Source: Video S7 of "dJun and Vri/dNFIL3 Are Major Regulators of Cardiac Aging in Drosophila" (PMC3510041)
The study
The authors compare gene expression in young and aging adult fly hearts, pick candidate genes and pathways, and test them by changing gene activity only in the adult heart and filming the heartbeat in intact flies.

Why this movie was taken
DJun, the fly Jun transcription factor, is one of the candidates tested. This is a 45-day-old male, w/Y;UAS-mitoGFP/+;Hand-GS/UAS-dJun-IR, in which double-stranded RNA against dJun is expressed in the heart. The heart-specific Hand-GeneSwitch driver is turned on by feeding RU486 during adulthood. The same driver expresses mitochondria-targeted GFP, which labels the heart (bright in this greyscale, single-panel view). The fly is anaesthetised with triethylamine, fixed by its wings and filmed through the cuticle on a fluorescence stereomicroscope. The paper gives acquisition as 1000 frames at 32 frames/s and this movie's speed as 10 fps. The file has 1000 frames. No clock or scale bar is described.

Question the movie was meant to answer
How does the heart beat (rate, regularity, diameter) in an old fly with dJun knocked down in the adult heart?

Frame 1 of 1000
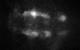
The adult fly heart is a muscular tube under the dorsal abdominal cuticle, and here it lies open: its two side walls, marked by mitoGFP in the mitochondria that fuel contraction, stand well apart around a dim lumen. Paired cardiomyocytes enclose that lumen. In flies generally, their circular myofibrils squeeze it in systole and drive hemolymph toward the head; in diastole the wall springs back, helped by its suspension, and the tube refills through valved openings, the ostia. The beat is myogenic: pacemaker activity within the heart sets the rhythm, which neural and hormonal inputs adjust, and in other work it becomes less regular with age.

The wide separation suggests diastole or a partly relaxed phase, but one frame cannot establish phase, rate or regularity. The wall signal is patchy, with one very bright spot, probably where mitochondria-rich cell bodies or neighbouring pericardial cells, in which Hand drivers are also often active, lie in focus under the cuticle; brightness alone cannot be read as mitochondrial health. Jun acts downstream of JNK stress signalling as part of the AP-1 transcription factor. Knocking it down only in the adult heart asks whether this old myocardium needs Jun to keep its rhythm and diameter, apart from any role in development.

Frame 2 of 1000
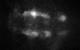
The heart wall does not move over this step: both rows of mitoGFP-labelled cardiomyocytes keep the same separation, and the lumen between them stays as wide as before. This cannot be taken as a held diastole or a pause in the rhythm, because the two images look identical down to their fine texture, so probably no new moment of the heartbeat was sampled. Whether the dJun-knockdown myocardium is relaxed, filling or about to contract remains open until the walls are seen to move.

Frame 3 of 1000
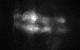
The heart contracts: both walls move inward together by similar amounts, and the gap between the two rows of cardiomyocytes falls by roughly half, leaving a narrow lumen. The dimmer stretch beyond the main bright segment narrows by somewhat less, a little under 40%, so the visible tube shortens its circular myofibrils in the same sampled step rather than one wall being dragged by body movement. This supports reading the earlier wide state as relaxed, and shows that this old, dJun-knockdown myocardium can still produce a substantial squeeze.

Underneath, a calcium rise is probably driving actin–myosin shortening and pushing hemolymph out of the lumen. The mitoGFP-labelled walls look thicker and partly brighter, as expected if contracting cells crowd their mitochondria together, though a shift in focus could contribute. The walls closed between two sampled moments, so neither the speed nor any travelling wave is resolved. This may not be peak systole, and one contraction says nothing about rate or regularity.

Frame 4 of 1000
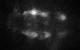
The heart relaxes and reopens: both walls move outward and the distance between the two rows of cardiomyocytes roughly doubles, restoring a wide, dim lumen. The fainter stretch beyond the main segment widens too, by about three quarters, so relaxation involves the whole visible tube, and opposite movement of the two walls again argues against body movement. The old, dJun-knockdown myocardium can therefore release its squeeze as well as generate it.

Underneath, the cardiomyocytes are probably pumping calcium back into the sarcoplasmic reticulum through SERCA, letting cross-bridges detach while elastic recoil and the alary muscles draw the wall out. Hemolymph would then enter through the ostia, though neither flow nor valves are visible. The mitoGFP-labelled walls become thinner and sharper, consistent with cells stretching back out, or with a return to focus.

This is one narrowing and reopening; maximum closure may have fallen between samples, and regularity needs more beats.

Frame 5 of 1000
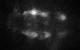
The heart wall does not move over this step: both rows of mitoGFP-labelled cardiomyocytes keep the same wide separation, along the main segment and in the fainter stretch beyond it. The two frames look identical, so this is probably a repeated image, and it shows only the same relaxed state again rather than a new moment of the beat.

That limits what can be said about diastole in this old, dJun-knockdown heart. In other fly work, diastolic intervals vary more from beat to beat than systolic ones (PMC5459509). With age, one study of intact, unanaesthetised flies traced the first slowing, at about 50 days, mainly to longer systole and slower relaxation, with diastolic intervals lengthening only later (PMC5362267). A repeated image with the lumen open would mimic a long diastole. Whether the myocardium is resting, still filling or about to fire again is therefore unresolved, and the single narrowing and reopening seen so far gives no beat interval.

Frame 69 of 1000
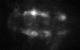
The dJun-knockdown heart has kept beating since the last note and still reopens after each squeeze: squeezed and open states alternated almost without a break, through about sixteen sampled squeezes, and the cardiomyocyte rows now stand apart again around a wide, dim lumen. Only one of those squeezes, near frame 43, looked shallow. In the latest beat the main segment narrows by nearly half, about as much as in the first contraction, then is open at the next sampled moment. Repeated squeeze and release imply that calcium release, cross-bridge cycling and calcium reuptake still work in this old myocardium, though calcium itself is not seen.

The lumen is about a twelfth narrower than before, but open phases over this stretch differ by a similar amount, so this probably reflects a different moment of filling rather than lasting loss of diastolic diameter. The fainter stretch narrows by only about a quarter here, yet it closed by about half in other squeezes of this stretch. It can therefore contract fully, and was probably caught at a slightly different moment of its own cycle. The even alternation suggests a steady rhythm, but with only about two samples per beat it cannot give a rate.

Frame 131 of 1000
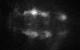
The dJun-knockdown heart keeps its pumping capacity, although its main segment passed through two spells without a sampled deep squeeze: about ten successive sampled moments around frames 71–89, and a shorter spell near 117–123. The heart was not arrested. At frame 81 the fainter stretch was closed by about half while the main segment had narrowed by only about a quarter, and the same state returned at 117 and 121. The two regions are therefore partly out of step, as expected if excitation spreads along the tube. The missing deep squeezes probably fell between samples as the beat drifted against the sampling, though weak or skipped beats remain possible.

Deep squeezes then returned, and the cardiomyocyte rows again stand far apart, nearly a tenth wider than in the last note, so diastolic diameter has not been lost. The latest squeeze narrows the main segment by a little over 40% and the fainter stretch by only about a fifth, which fits the same mismatch in timing. At the opposite end, the dim edge of the tube draws inward along the heart's axis during the squeeze, so the wall may also shorten lengthwise, perhaps through ventral longitudinal muscle.

Stable stroke and full reopening argue against progressive weakening under anaesthesia so far.

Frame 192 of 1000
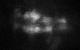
The dJun-knockdown heart is captured mid-squeeze after another spell, around frames 177–191, in which the main segment showed no deep closure at any sampled moment. Its contractile reserve looks unchanged: within that spell it still opened about as wide as in the last note, and it has now narrowed by roughly 40%. Both main segment and fainter stretch kept changing width through the spell, so this was not a silent heart. Either the samples kept missing peak systole, which is probable, or several beats were weak.

The fainter stretch is now closed by more than half of its full opening, so it does not contract less than the main segment. One sample earlier both regions were already about a fifth narrower than when open. Successive samples are about half a beat apart, so they probably come from different phases and cannot show which region moved first. A spread of excitation between cardiomyocytes, probably through gap junctions, could still set the two regions slightly apart in time; intact adult fly hearts in other work beat in both anterograde and retrograde epochs (PMC5362267).

The dim edge at the opposite end again draws inward, supporting some lengthwise shortening. This stroke gives no sign of progressive weakening.

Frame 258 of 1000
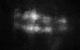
The dJun-knockdown heart has returned to near-continuous alternation between open and squeezed, broken only by a short run of four open moments around frames 225–231, and it still squeezes strongly. It is contracted again, its cardiomyocyte rows about as close together as in the last note. In this latest beat the main segment goes from squeezed to wide open to squeezed in successive sampled moments, its width falling by a little over 40%. Contraction and recoil both look preserved, with no sign of fatigue or of a heart stuck in systole.

The fainter stretch now narrows by about half in the same step as the main segment, and in several other squeezes of this stretch it closed by about two thirds, deeper than in the first beats of the movie. Its myocardium may be shortening more strongly, or its timing relative to the main segment and to the samples may have shifted so that its peak is now caught. Conduction probably crosses this part of the tube faster than the sampling can follow.

Only one open moment separates the two squeezes, so diastole here is probably brief. Undersampling could produce the same alternation, so neither rate nor rhythm can be read from it.

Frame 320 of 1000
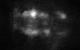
The dJun-knockdown heart is caught partly open, with its two ends in different states. The main segment is at only about four-fifths of its width in the preceding open phase, and the dim edge at its end is still drawn inward. The fainter stretch at the other end, however, is fully open. The same configuration appeared near frames 225 and 287, so it is a recurring phase of this heart's beat rather than a single odd contraction.

Two readings fit. The heart may be relaxing, with calcium removal and cross-bridge detachment further along in the fainter stretch. Or it may be starting to contract, with the main segment closing first and hemolymph distending the fainter stretch before it follows. Samples about half a beat apart cannot separate these, so neither the direction of the activation wave nor a change in direction can be inferred.

The narrowest state sampled just before is only about a quarter below the open width. Its peak was probably missed, so a weaker beat cannot be inferred. The last full opening is at least as wide as before, so diastolic diameter holds, and between the last note and this one deep squeezes continued with only brief gaps. Rhythm remains unresolved.

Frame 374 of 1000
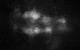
The dJun-knockdown heart squeezes unevenly along its length, with closure now deepest toward the fainter stretch. In the current frame the cardiomyocyte rows there stand about half as far apart as at the preceding open moment, against about 40% narrowing in the neighbouring part of the main segment and only about a fifth around its brightest spot. The slanted wall suggests a contraction gradient, and the previous, deeper squeeze shows it too.

Before these squeezes, until about frame 337, the main segment hovered at intermediate to wide openings for some nine sampled moments without a deep closure. The heart was still beating: the fainter stretch alternated between fully open and slightly narrowed, and the dim edge at the opposite end moved in and out, from one sample to the next. The samples were probably falling on the two slopes of each beat and missing its peak, so this was not an arrest or a long diastole. Deep squeezes then returned.

The gradient could mean that activation starts near the fainter stretch, that it reaches that stretch last and leaves it last, or that shortening is stronger there. Samples this sparse do not give the direction. Between the latest squeezes the main segment reopens only to about its width in the last note; full diastole was probably missed, so this shows neither incomplete relaxation nor an irregular rhythm.

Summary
The adult fly heart is a muscular tube. Paired cardiomyocytes shorten circular myofibrils to expel hemolymph, then relax and are drawn open, so the lumen can refill. The beat is known to be myogenic; calcium cycling and flow are inferred here.

The 45-day-old, dJun-knockdown heart kept beating throughout, to the end of the file beyond the last note. Both walls closed at frame 3 and reopened at frame 4, and the cycle recurred to frame 1000. Well-captured squeezes narrowed the main segment by about half, and neither open nor squeezed width changed steadily, so there is no sign of progressive failure or arrest.

The regions of the tube were not always in step. The fainter stretch was closed while the main segment was still largely open at frames 81, 117 and 121, fully open while the main segment was partly closed at frame 321, and closed most deeply at frame 374. Near-continuous alternation between open and squeezed was interrupted by spells without a deep squeeze, near frames 71–89, 177–191 and 319–337. Motion of the tube's ends shows that the beat continued through the last of these. Later in the file the alternation is less steady.

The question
The movie answers partly. It clearly shows that the old, dJun-knockdown heart beats repeatedly, with strong squeezes and full reopening (open, frames 1, 4, 69 and 131; squeezed, frames 3, 258 and 374). Diameter can be judged only as relative narrowing, because there is no scale bar.

Rate cannot be given with confidence. The typical spacing is one squeeze per four file frames, at the limit of the sampling checked here. At 32 frames/s that would be 8 beats/s, well above the 1–3 Hz of semi-intact fly hearts (PMC5459509), so the real frame interval may be longer. The early alternation suggests a fairly regular beat, but undersampling could hide brief pauses or create false irregularity.

In the study's own movie of a 45-day-old fly without the dJun hairpin, the heart squeezes about once per eight file frames and holds itself open for up to about 26, against about 10 here. This dJun-knockdown heart therefore looks faster and less prone to long diastolic pauses, if both files share a time base. One fly per genotype cannot show that the knockdown caused it.

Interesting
1. The ends of the tube are partly out of phase: the fainter stretch can be closed while the main segment is open (frame 81), or open while the main segment and far edge are drawn in (frame 321). One activation wave with a fixed direction could produce both; pacemaker switching is not needed, but is not excluded. Confidence is moderate in the mismatch, low in its direction. High-speed imaging of a heart calcium reporter at several positions would test it.

2. The dim end of the tube draws inward along its axis during squeezes, consistently through the movie. Ventral longitudinal muscle, known to lie under the adult heart (PMC10744189), could be shortening it, or a curved wall could be leaving the focal plane. Confidence is high in the movement, low in its cause. High-speed optical sectioning with labelled myofibrils would separate these.

3. Deep squeezes vanish from the samples in irregularly spaced spells, notably frames 319–337, where the main segment hovers at intermediate widths while both ends keep alternating. The images also keep changing, whereas during the control's long pauses they become nearly still. Slow drift between beat and sampling is the simplest explanation; changes in rate or stroke remain possible. Confidence is high that the frames 319–337 spell is not an arrest, low on whether rhythm changed. Original timestamped frames, or filming above 100 frames/s with matched controls, would decide.

